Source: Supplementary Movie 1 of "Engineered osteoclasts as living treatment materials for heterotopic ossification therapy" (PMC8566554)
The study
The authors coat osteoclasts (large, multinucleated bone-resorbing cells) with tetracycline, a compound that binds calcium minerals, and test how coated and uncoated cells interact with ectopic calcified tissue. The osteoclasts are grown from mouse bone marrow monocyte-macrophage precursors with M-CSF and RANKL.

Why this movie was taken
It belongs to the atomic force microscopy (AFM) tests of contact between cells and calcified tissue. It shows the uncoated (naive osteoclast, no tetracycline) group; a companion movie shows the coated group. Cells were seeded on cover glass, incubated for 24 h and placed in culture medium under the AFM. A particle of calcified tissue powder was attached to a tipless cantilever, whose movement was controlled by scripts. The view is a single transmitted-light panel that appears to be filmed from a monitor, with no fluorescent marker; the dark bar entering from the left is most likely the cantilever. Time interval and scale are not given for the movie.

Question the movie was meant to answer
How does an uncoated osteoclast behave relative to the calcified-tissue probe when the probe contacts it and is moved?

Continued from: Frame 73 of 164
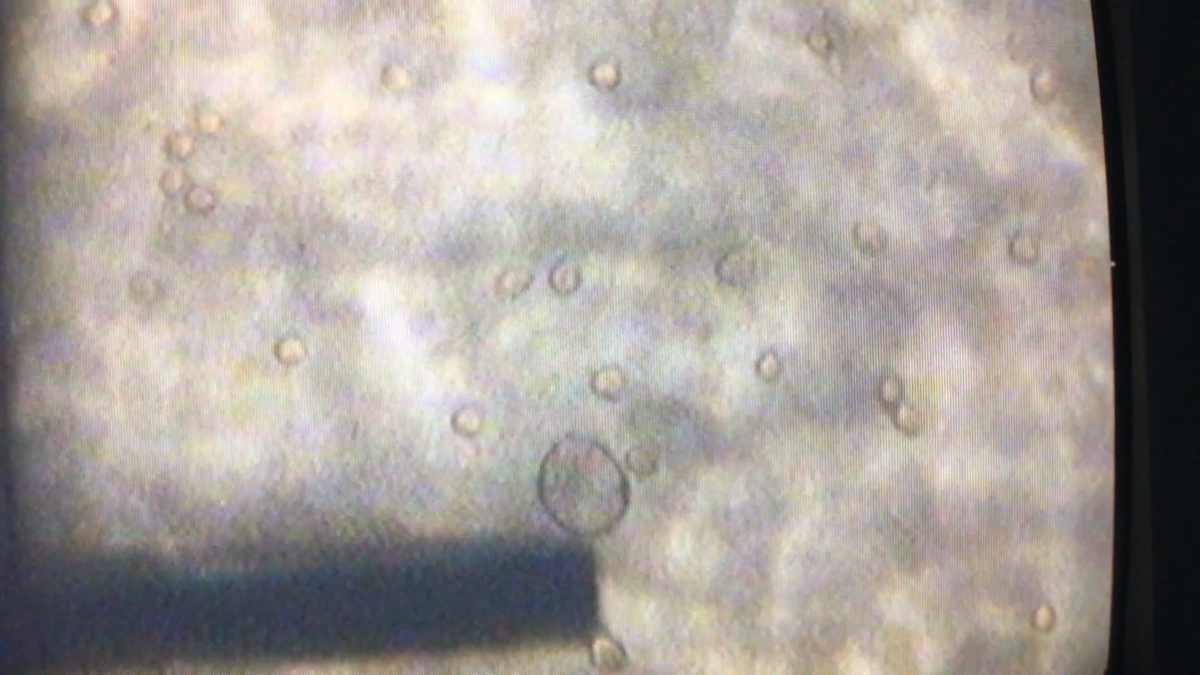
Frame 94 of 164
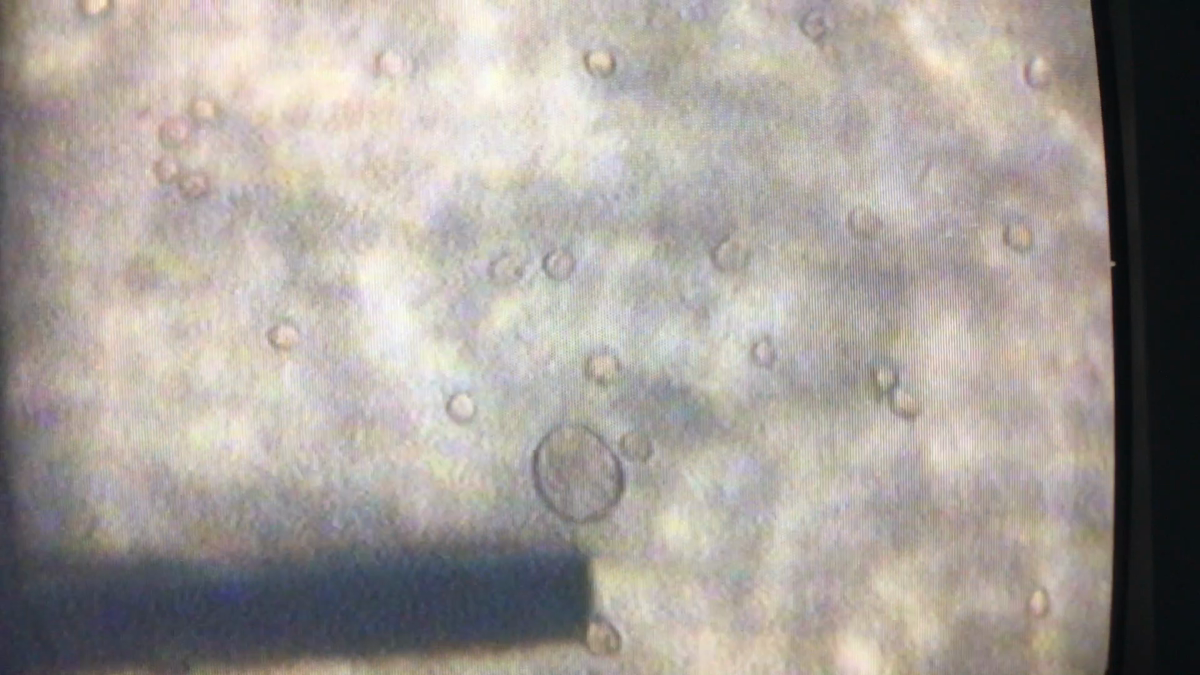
The osteoclast is now fully separated from the probe's outline and neither follows nor recoils, so no bond to mineral is visibly holding the two together. The separation comes early: the cantilever moves on until a clear gap of about a third of the cell's width lies between them, and that gap then holds while cells and probe drift together.

The osteoclast keeps the same slightly oval outline and its spacing from its small neighbour. A cell released from a strong bond would probably have lengthened toward the probe and then rounded up, and neither is seen. This supports the oval as its resting shape, held by cortical tension. No strand is resolved across the gap, although a membrane tether well under a micrometre thick could escape this view.

The small cell at the probe's far corner also keeps its place, so it is not being swept along. The clean parting fits a non-adhesive bare surface, but equally a particle that never touched it.

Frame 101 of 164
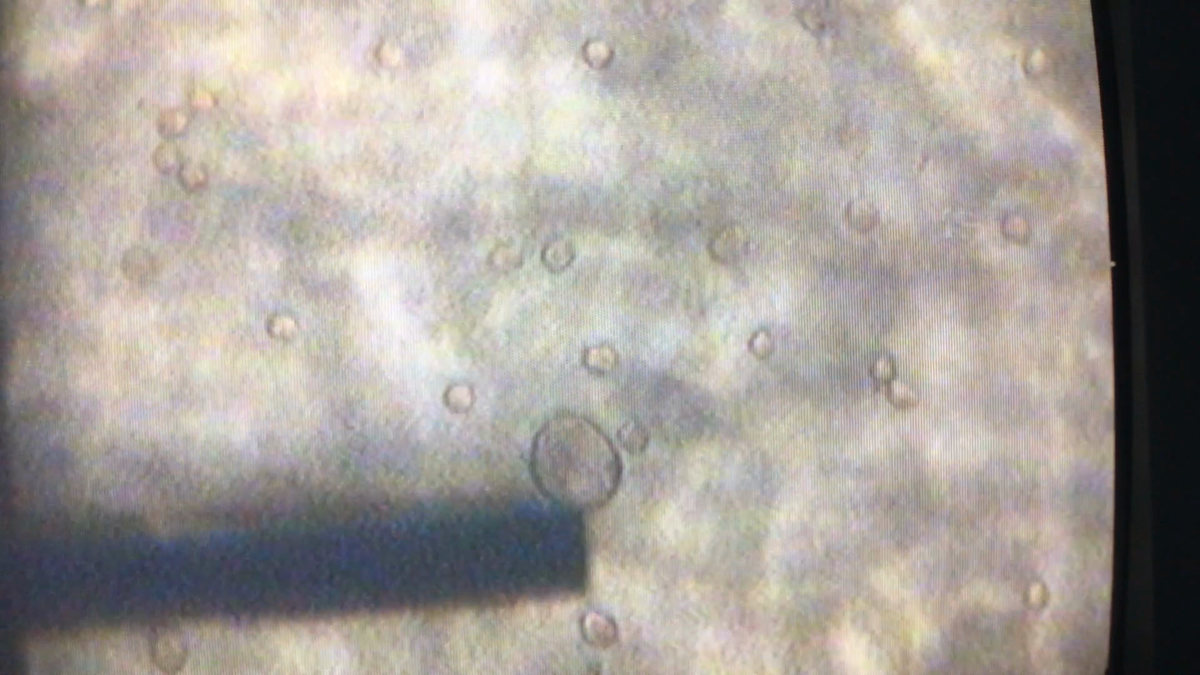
The osteoclast holds its ground and shape as the probe turns back toward it, showing neither pull toward the mineral nor recoil from it. In the middle of the interval, after a brief pause, the cantilever reverses and closes the gap, travelling roughly two-fifths of the osteoclast's width relative to the cells. Its edge now just meets the near rim in projection. The osteoclast moves essentially with the field's drift and keeps its spacing from its small neighbour; its rim stays smooth and slightly oval, with no dent where the two outlines meet.

The meeting of outlines is not proof of contact, since the cantilever may lie well above the cell. The small cell beyond the probe's far edge is now exposed, still round and in place, so the probe did not carry it away either.

This reversal corrects my reading of simple withdrawal: the operator is probably repositioning the particle for an approach. The earlier clean parting therefore says even less about adhesion.

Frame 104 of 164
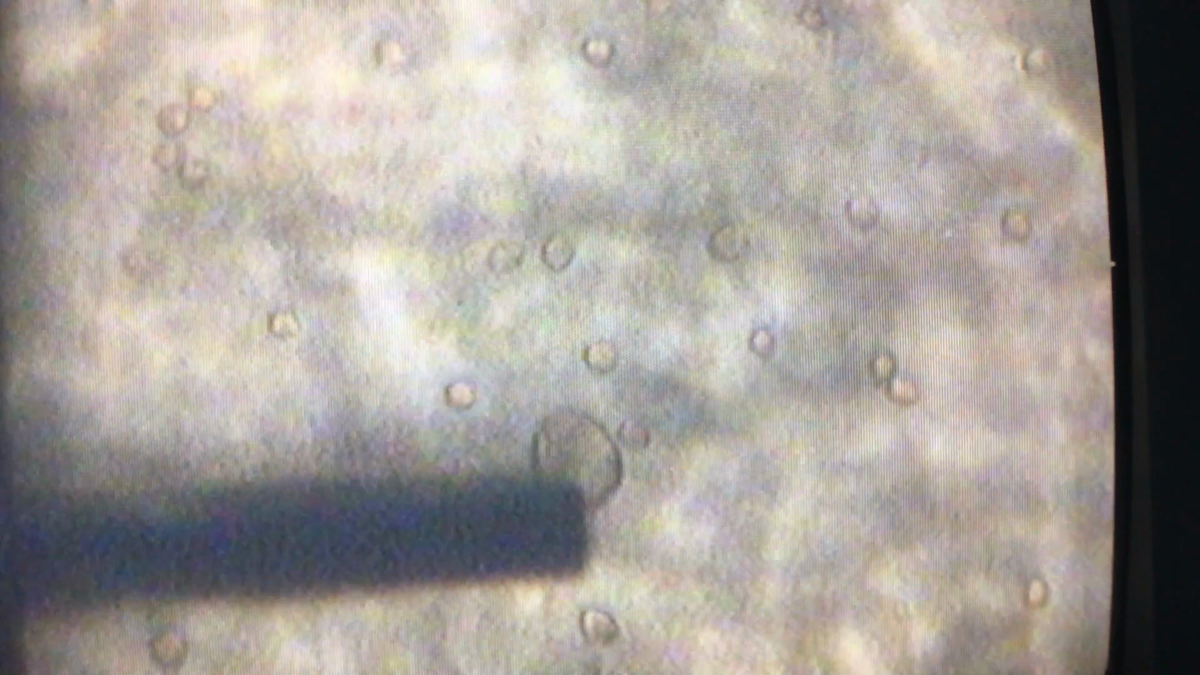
The osteoclast stays anchored as the probe comes back over it, and it is neither pushed ahead nor indented. The cantilever advances in small steps, the largest at the end, covering roughly a quarter of the cell's width in all and hiding the near rim. The osteoclast moves only with the slight field drift, keeping its width and its spacing from the small neighbour. Its near flank, still visible just past the cantilever's end, curves smoothly without a bulge or fold.

A particle pressing sideways on a poorly spread, rounded cell should flatten the near side or roll the cell, so the particle is probably still above the membrane, or touching it too gently to load the cortex. The upper rim is fainter and the left edge looks straighter, but the small neighbour fades too, so focus or uneven contrast explains this better than membrane deformation.

The continued return supports repositioning for an approach; adhesion remains untested on this evidence.

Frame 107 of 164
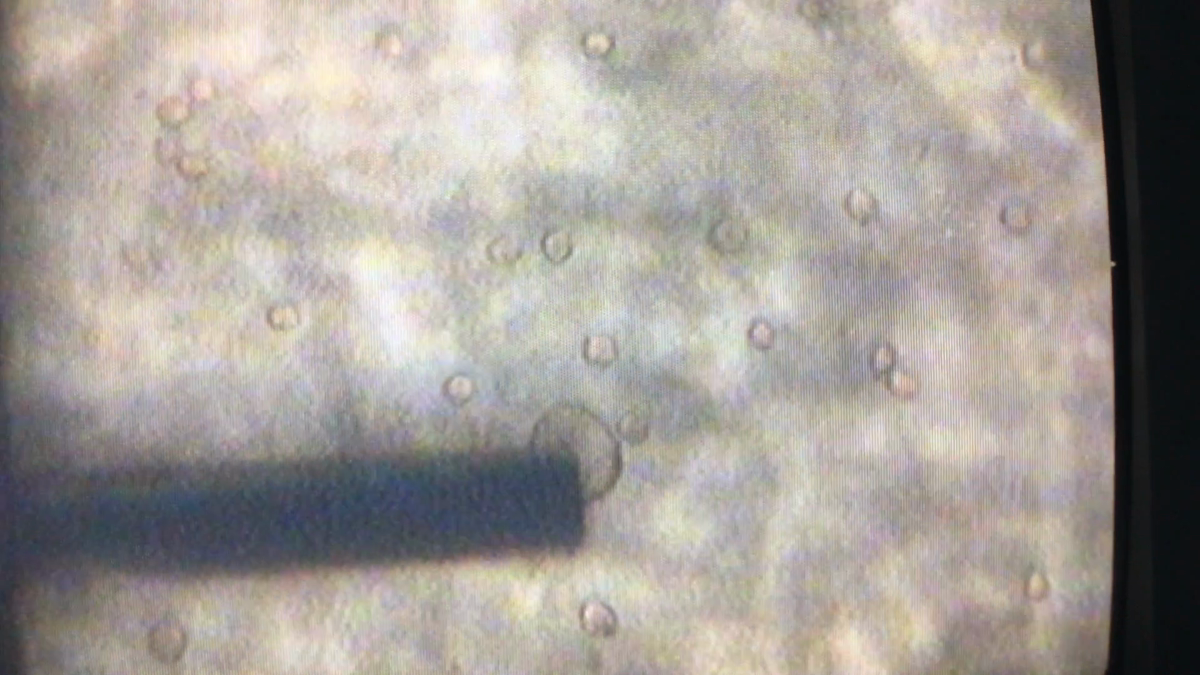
The osteoclast keeps its footing as the probe advances further over it, and it is neither pushed along nor dented. Cell and small neighbour share only the field's slight drift and keep their spacing. The cantilever gains a little over a fifth of the cell's width on them, in similar steps from frame to frame. Its end now hides about the lower half of the near flank, while the crown and the flank beyond its tip still form one rounded arc, with no bulge where displaced cytoplasm would be expected to go.

That steady progress suits an operator still bringing the particle over the cell body, and nothing yet shows it being lowered onto the membrane. A soft, gently loaded cortex could also hide a small dent beneath the cantilever. The side that looked straighter before now curves again, which supports uneven contrast over deformation. The bare surface's grip on mineral therefore remains untested here.

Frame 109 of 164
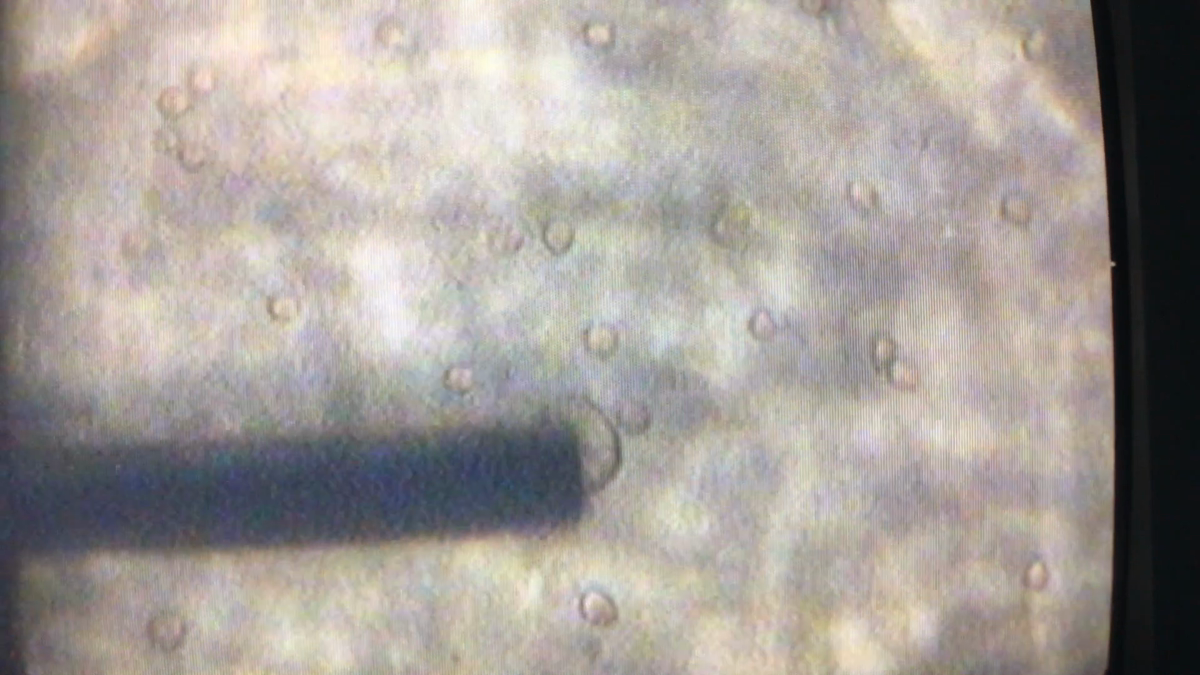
The osteoclast stays anchored as the probe continues its advance over it, so the bare cell is still neither pushed ahead nor visibly dragged by the mineral. The cantilever gains roughly a sixth of the cell's width on the cells, more of it in the second half, while the osteoclast and its small neighbour share only the field's drift and keep their spacing.

The flank beyond the cantilever's end remains a smooth arc, without a bulge of displaced cytoplasm or a strand of membrane. The crown and far shoulder have become hard to trace, but many distant small cells also blur or look cup-shaped, so defocus and the cantilever's shadow explain this better than collapse of the cortex.

The operator is probably still aligning the particle above the cell; light, slipping contact remains possible, so adhesion is still untested.

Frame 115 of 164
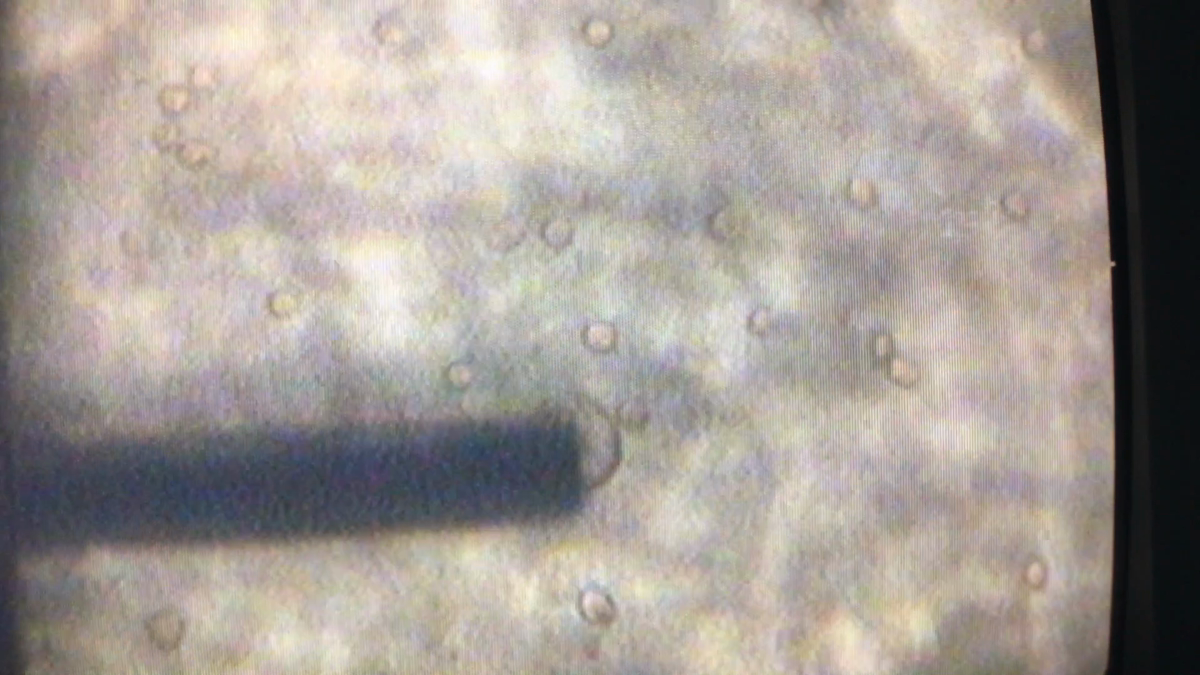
The osteoclast stays anchored and keeps its shape while the probe rests over it. The cantilever gains only a few hundredths of the cell's width at the start, then moves solely with the field's drift, and the osteoclast keeps its place beside its small neighbour. The flank beyond the cantilever's end is still one smooth arc of the same width, with no bulge of squeezed cytoplasm, no strand and no spreading toward the probe.

This rest could be the end of sideways alignment, in which the particle is lowered onto the membrane, but vertical movement does not show in this top view. The probe has halted between strides before, and its midline still lies about a third of the cell's width off the cell's centre, so another halt is at least as likely. A gentle press would be carried by the cortex under the particle, hidden by the cantilever, and a weak bond would appear in the cantilever's deflection rather than in the outline. The small neighbour's fading resembles earlier changes in contrast, not cell loss. Contact, and therefore adhesion, remains unproven.

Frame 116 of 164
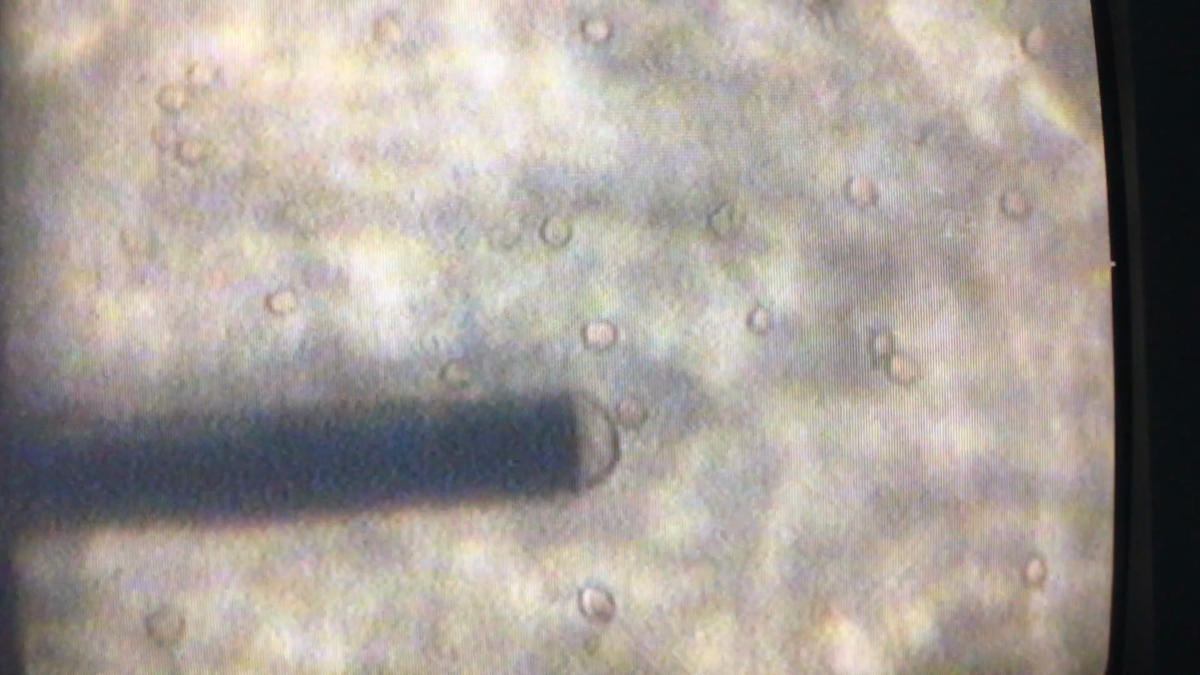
The osteoclast stays anchored through the quickest probe step so far, so its bare surface still shows no grip on the mineral strong enough to carry the cell along. Within a single frame the cantilever jumps roughly a quarter of the cell's width, while the osteoclast moves only with the field's slight drift. Its crown is now covered, and the flank beyond the cantilever's end forms an even half-moon, without a bulge, dent or strand.

A fast sideways step gives a viscous cortex little time to flow, so a firmly attached particle should have dragged or distorted the cell. A particle clear of the membrane, or slipping lightly over it, fits better. The step also shows that the preceding rest was only a halt between strides. The cantilever is now nearly centred across the cell, a sensible position for lowering the particle, but contact is still unseen. The small neighbour is clear again in its old place, confirming a focus or contrast change rather than cell loss.

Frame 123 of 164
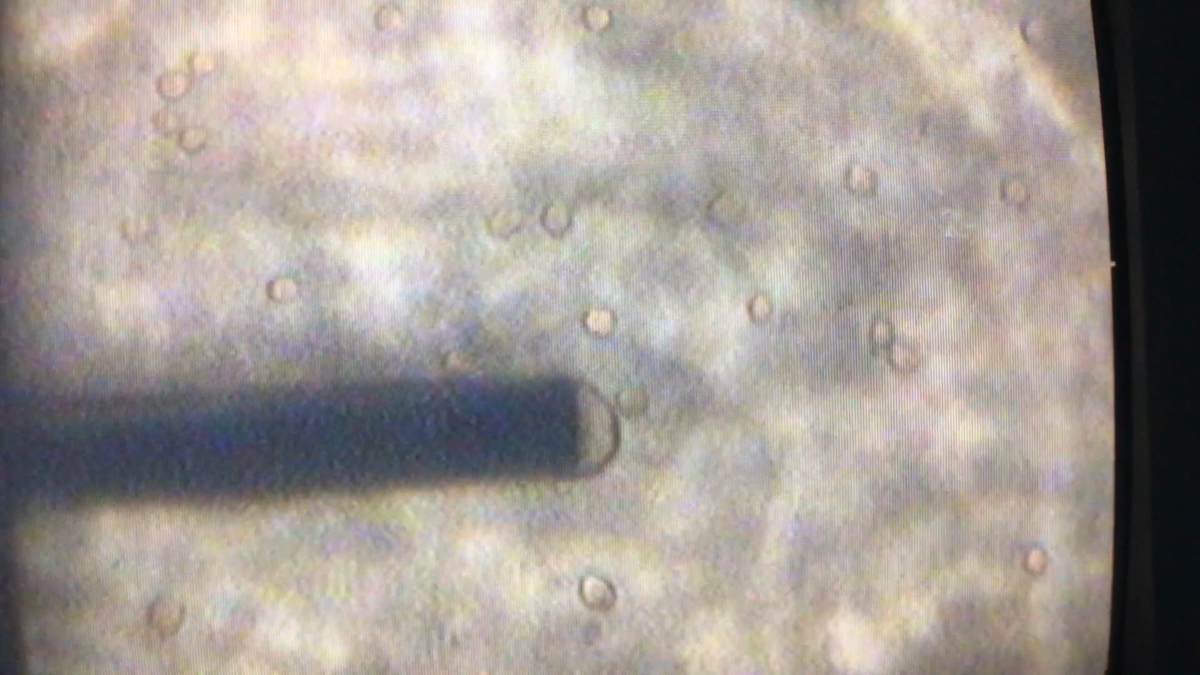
The osteoclast shows no delayed response to the fast step that ended the last interval: it neither creeps toward the probe nor springs back. In the first two frames the cantilever gains about another tenth of the cell's width on the osteoclast, settling on its centre line, and then travels only with the shared drift of the field. The osteoclast keeps its spacing from the small neighbour, and the half-moon beyond the cantilever's end stays smooth, without a bulge or strand.

That stillness adds something. A cell sheared by a bound particle would probably go on deforming for a while, as its cortex and cytoplasm flowed under a held load, and none of this is visible. A particle still clear of the membrane, or one that slipped without gripping, fits better.

The probe now stays centred over the cell, which would suit a vertical approach. Lowering and any small dent would be hidden here, so contact and adhesion remain unproven.

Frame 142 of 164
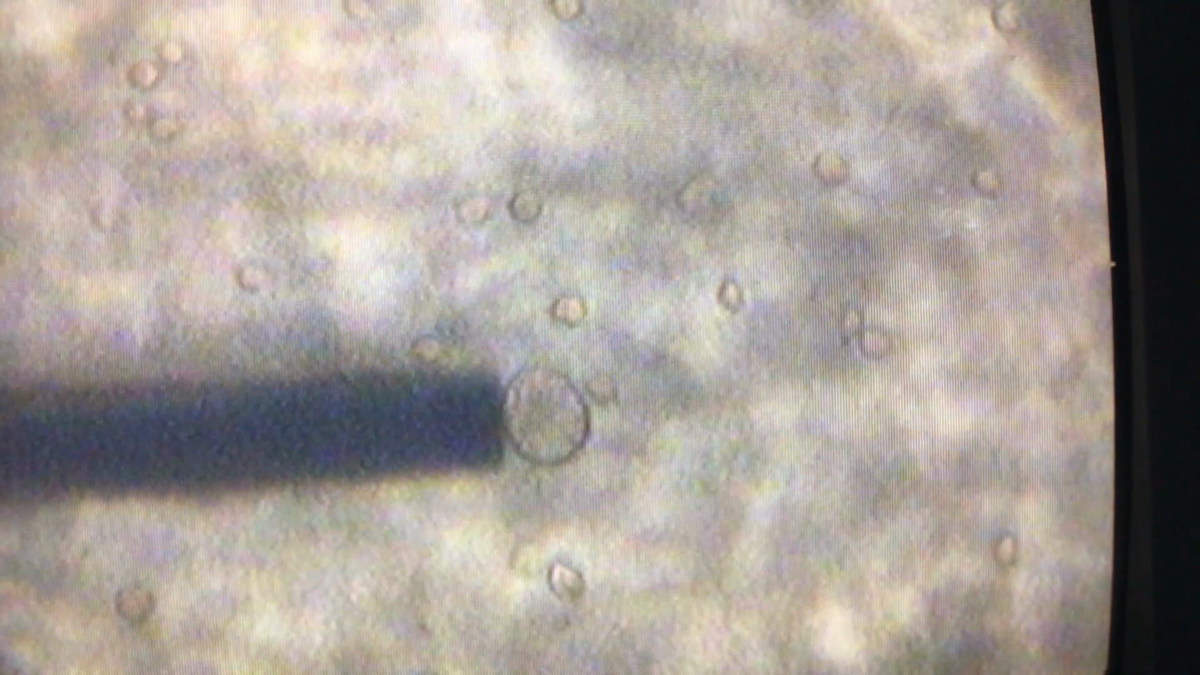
The osteoclast lets the probe go without following it, so its bare surface again shows no bond to mineral strong enough to drag or stretch the cell. Cell and probe first share the field's drift; then, in the second half of the interval, the cantilever draws back along its own long axis by somewhat more than half the cell's width. The osteoclast keeps its spacing from its small neighbour.

Nearly the whole rim is now exposed, including the side that lay under the cantilever, with no lasting dent, tear or visible membrane strand. The cell remains slightly longer across this new pulling direction, as it was during the earlier sideways withdrawal. A bound particle should have drawn it out toward the cantilever, so the unchanged long axis strengthens the case for a resting shape.

If the preceding pause included contact, the bare surface released readily. The particle may equally never have touched it, since neither lowering nor cantilever deflection can be read here.

